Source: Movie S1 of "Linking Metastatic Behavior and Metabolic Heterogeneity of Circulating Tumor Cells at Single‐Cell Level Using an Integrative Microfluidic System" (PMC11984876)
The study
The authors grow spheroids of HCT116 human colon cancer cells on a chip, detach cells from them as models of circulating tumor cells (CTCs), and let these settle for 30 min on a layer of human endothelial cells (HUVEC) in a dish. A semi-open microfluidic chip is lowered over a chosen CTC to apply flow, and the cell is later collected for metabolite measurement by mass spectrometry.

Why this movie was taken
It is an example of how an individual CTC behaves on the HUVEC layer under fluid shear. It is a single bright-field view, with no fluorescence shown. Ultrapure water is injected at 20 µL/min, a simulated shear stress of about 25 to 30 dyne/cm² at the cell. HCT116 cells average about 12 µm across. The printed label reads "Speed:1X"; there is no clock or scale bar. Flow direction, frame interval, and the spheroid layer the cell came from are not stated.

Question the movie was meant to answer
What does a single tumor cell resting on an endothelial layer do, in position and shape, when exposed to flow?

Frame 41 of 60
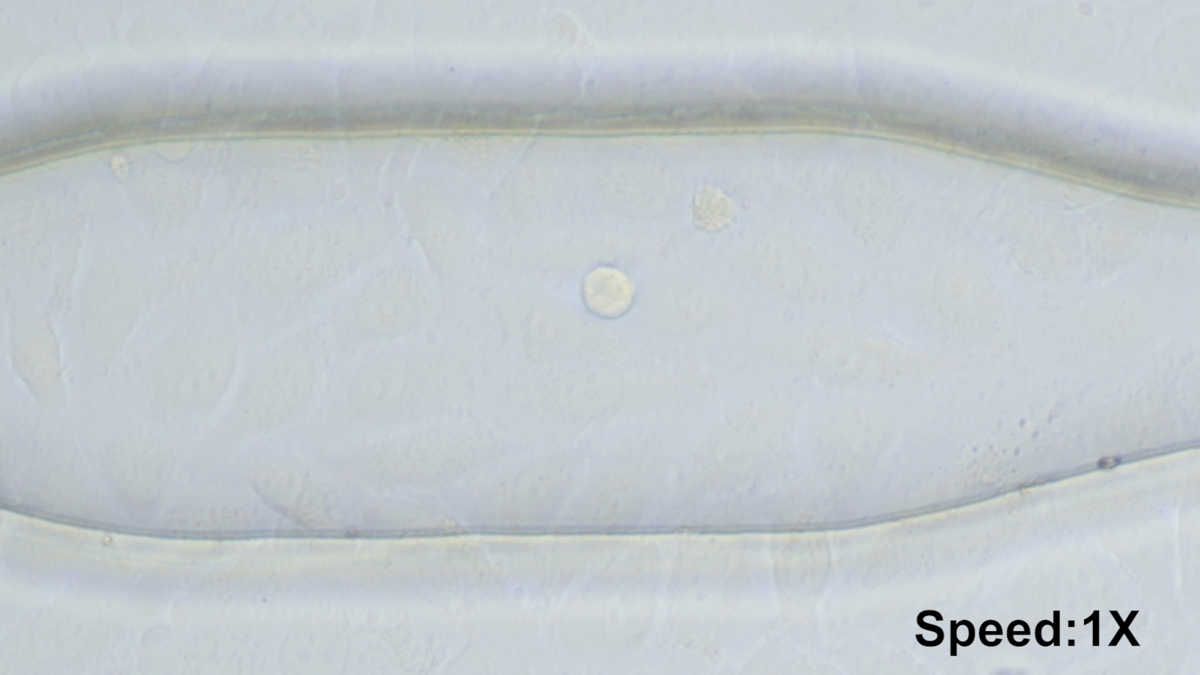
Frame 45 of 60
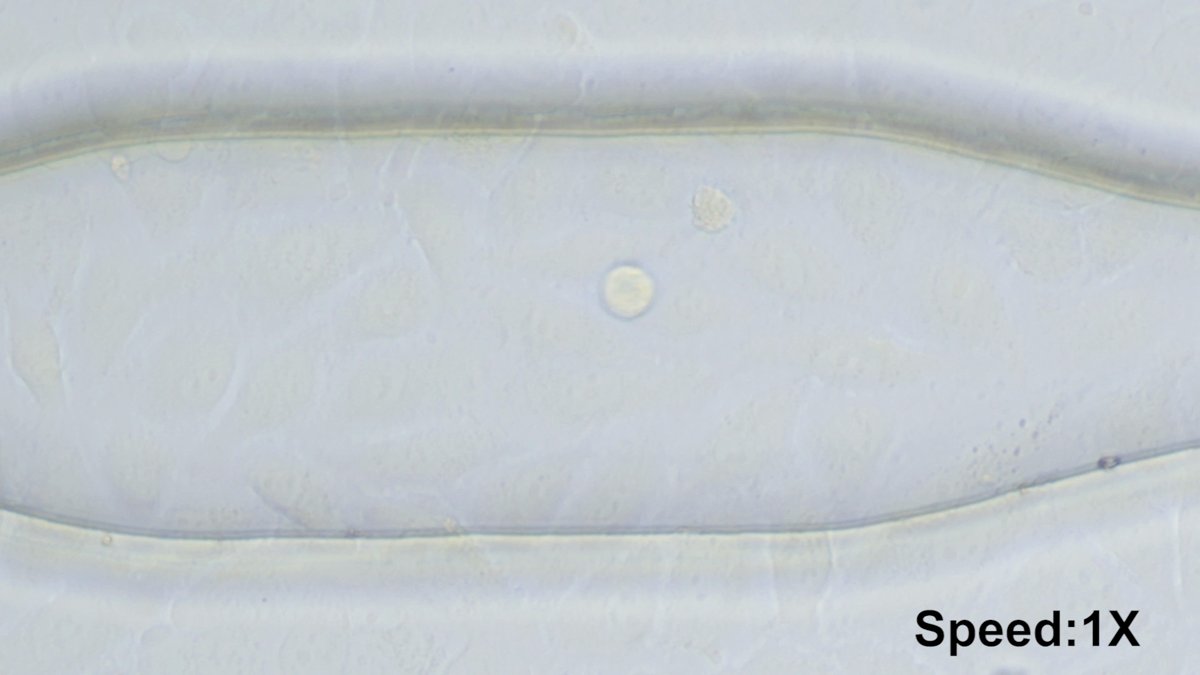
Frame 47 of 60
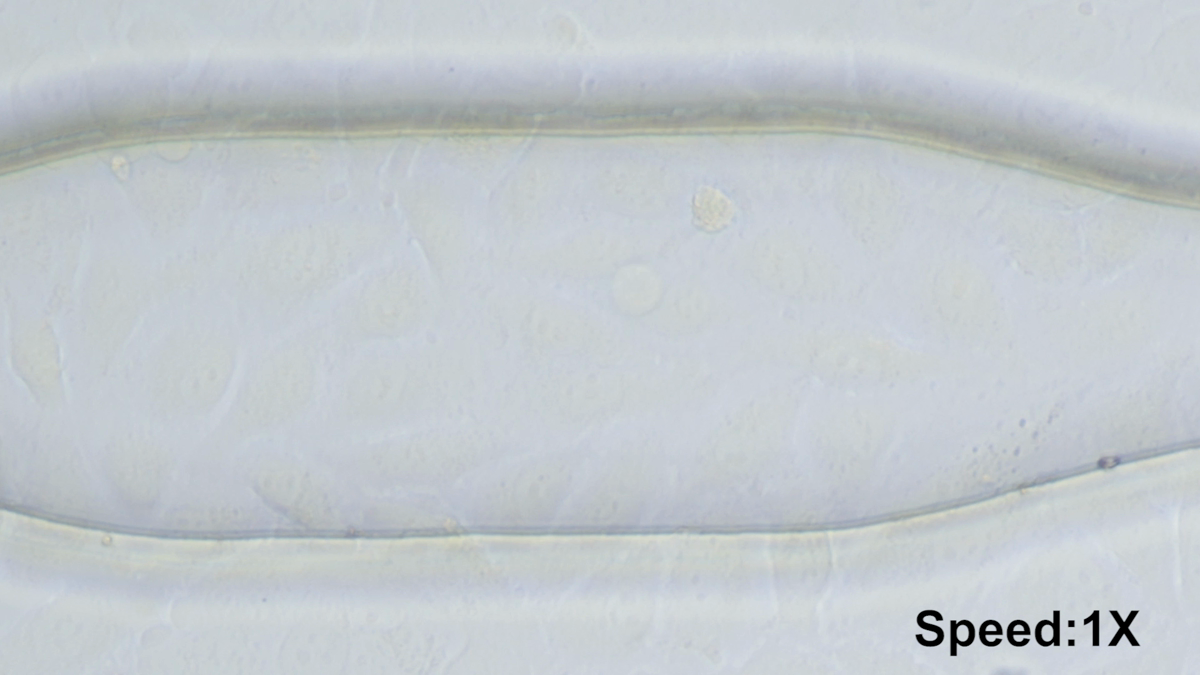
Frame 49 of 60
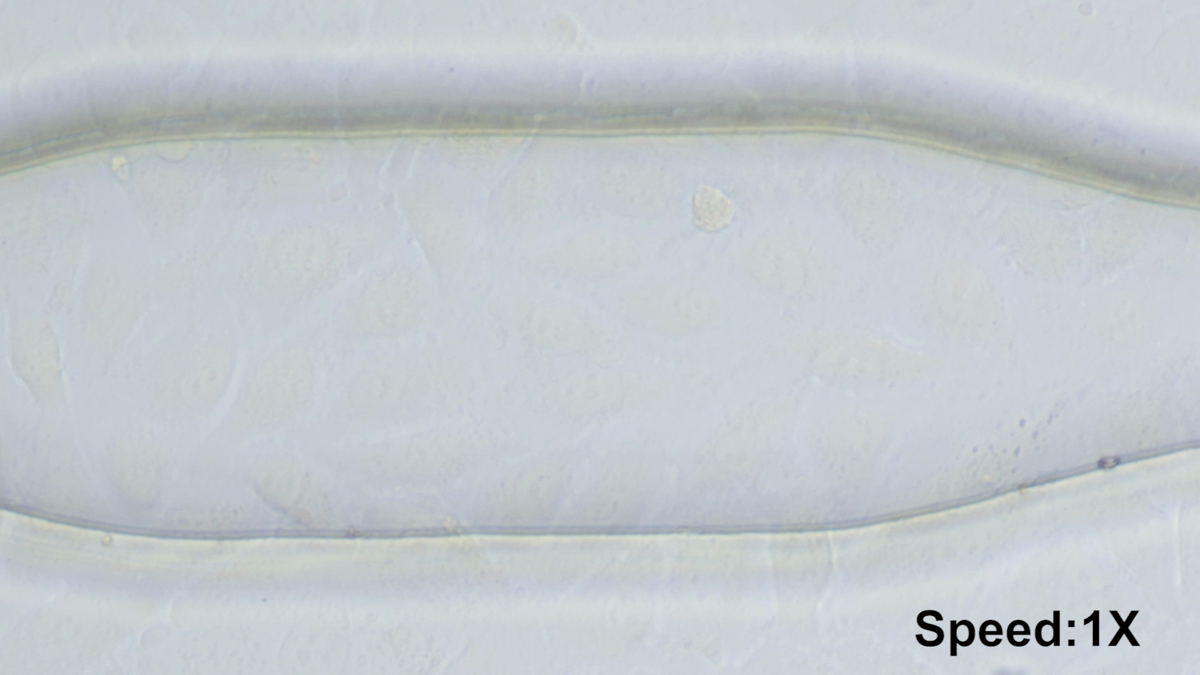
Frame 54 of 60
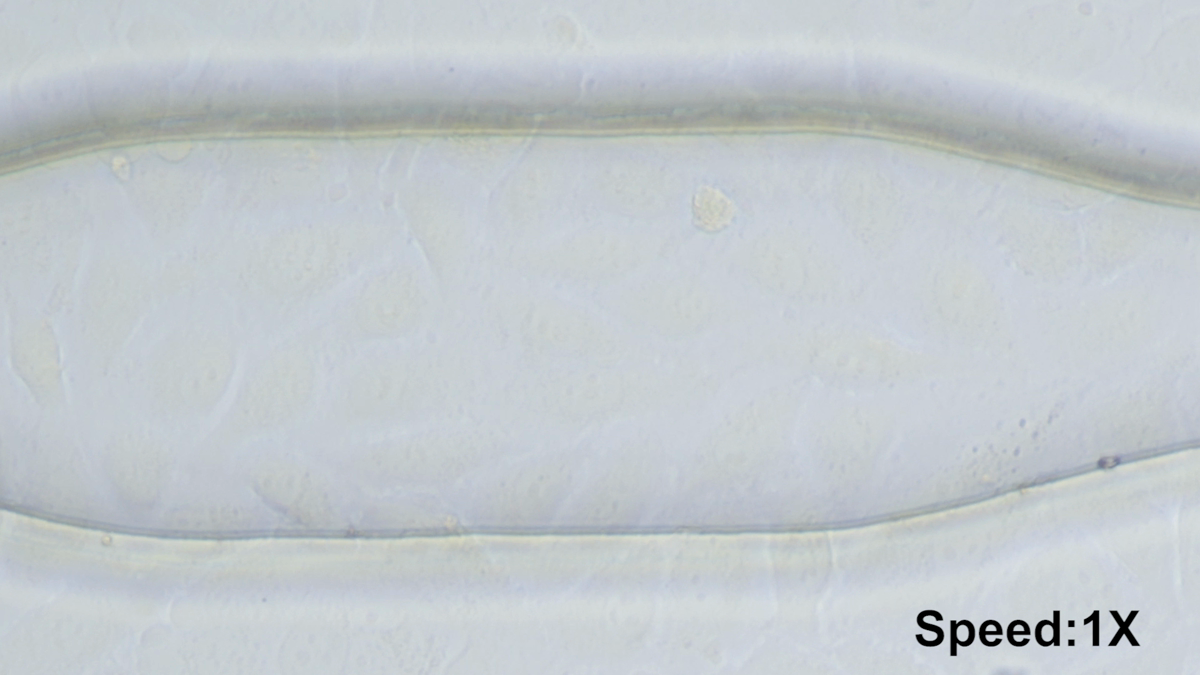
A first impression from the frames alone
A full-size, pale, round ghost slightly ahead of the last sharp position, then nothing. Seen: the refractile cell at frames 45 to 46 is replaced at 47 to 48 by a pale disc of about the same diameter, about 2 µm further on, and is absent at 49 with no streak and no remnant. Because the ghost lies at a new position, it cannot be a simple blend of the frame 46 image with an empty one; an additional intermediate position is needed. Inference: either the cell paused there and was swept off partway through an exposure, or it lost refractive contents by osmotic lysis and the shell was washed away by the next image. The two readings mean different things for a cell meant for metabolite measurement: intact recovery or spilled contents.

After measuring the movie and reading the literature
Pale cell ghost is probably a camera exposure effect
As the rolling tumor cell is washed away, one distinct image shows it at about a quarter of its normal contrast, most likely because it left partway through the exposure; 2 of 4 releases in these movies show such a ghost, so bursting of the cell is not needed to explain it.

The deciding evidence, raw frames with exposure time, is not available, so the cause below is inferred. The pale disc itself is real. It is one distinct image shown twice (frames 47-48), 8.7 px (about 2 µm) ahead of the last full-contrast cell, at about 26-29% of its contrast; empty frames give under 1%. A blend of frame 46 with an empty image is rejected: the old position carries only about 1%, against 26.5% for a synthetic blend.

Release partway through an exposure fits best. The ghost keeps a bright centre and dark rim, and its width (56-57 px) continues the rise from 51 to 55 px. A cell that had emptied should not remain a pale copy of an intact one. Rolling frames are smeared along the flow but not across it, with a fitted smear similar to the step between images in 5 of 5 frames, so exposures are long. At the simulated 17 mm/s a freed cell would leave no visible streak (inference).

Of four releases across the movies, two show a ghost. In Movie 3 all three cells of a cluster appear faintly together (7-8%, correlation 0.37-0.38 against a null maximum of 0.13), which makes bursting an unlikely cause. Movie 2 and the small cell in Movie 4 show none. Missing ghosts are expected if some releases fall between or near the edge of exposures, but that timing is untested.

Several measurements do not fit neatly. Dimming is uneven at the very centre and in blue. The small old-position share is slightly above its null. Movie 3's ghost is displaced more than twice its preceding steps and rests on a single background frame. The ghost could not be shown to be less blurred: one fit failed, and its sharper edges are not unique. Blending of unshown raw frames during export therefore remains possible; it too would be an imaging effect.

Lysis is not absurd: the cell is in ultrapure water and widens about 8%, and published cells rupture in distilled water over seconds to minutes. No dye was shown, so partial leakage is untested.

The paper reports this event as de-adhesion after stable rolling; Figure 3F(d) ends in an empty panel and omits the ghost. No discussion of exposure or lysis was found, and supplement images could not be displayed. The ghost says nothing about whether the cell was recovered intact.

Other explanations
Blending in video export of a displaced, unshown raw frame with empty ones (about 5%). Not separable without raw data; also an imaging effect. Movie 3's 3X label, its large ghost shift and the small old-position share leave room for it; alpha of 0.07 is not a simple one-in-three mix (inference).
Osmotic lysis leaving a shell (about 3%). For: ultrapure water; the cell widens from 51 to 55 px before leaving; distilled water makes CHO cells swell at once, with slow ruptures over a few seconds often seen (PMC7750460). Against: core and rim are both dimmed; frame 45 is still at full contrast one distinct image earlier; three cells in Movie 3 are faint together. Gastric cancer cells rupture within 5 min in water (PMC5731883), which neither requires nor excludes this. No viability dye is shown, so lysis is untested directly.
Simple blend of frames 46 and an empty frame (under 1%): rejected.
Lifting out of focus (about 1%): same size and a visible rim count against it; a small focus change is not excluded.

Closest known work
PMC11984876 (source, opened): the same event reported as de-adhesion; ghost not mentioned. PMC7698501 (nearest for the mechanism, opened): moving particles are elongated in proportion to exposure time, the same physics; passages read do not treat an object leaving mid-exposure. PMC7750460 (opened): CHO cells in distilled water, no flow; the lysis rival. PMC5731883 (opened): gastric cancer cells rupture within 5 min in water. PMC13115945 (not opened, abstract): melanoma rolling under shear. What is left as new is only that this paper's movies contain such partial images; no new biology.

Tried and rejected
Unshifted blend: rejected. Blur-length fit of the ghost: failed, the early template does not match the rolled cell (residual 0.57). Edge sharpness: in the predicted direction against frame 45 but not unique. First Movie 3 colour fit was weak (frame 146 best at zero shift, alpha 0.10, one cell 0.025) and was redone on median-corrected brightness. Movie 2: no ghost, alpha at most 0.018 and correlation at most 0.066. Movie 4 small cell, added at this check: no faint copy visible in difference images at frames 39-41; the remaining signal is movement of its neighbour. Supplement images: not displayable.

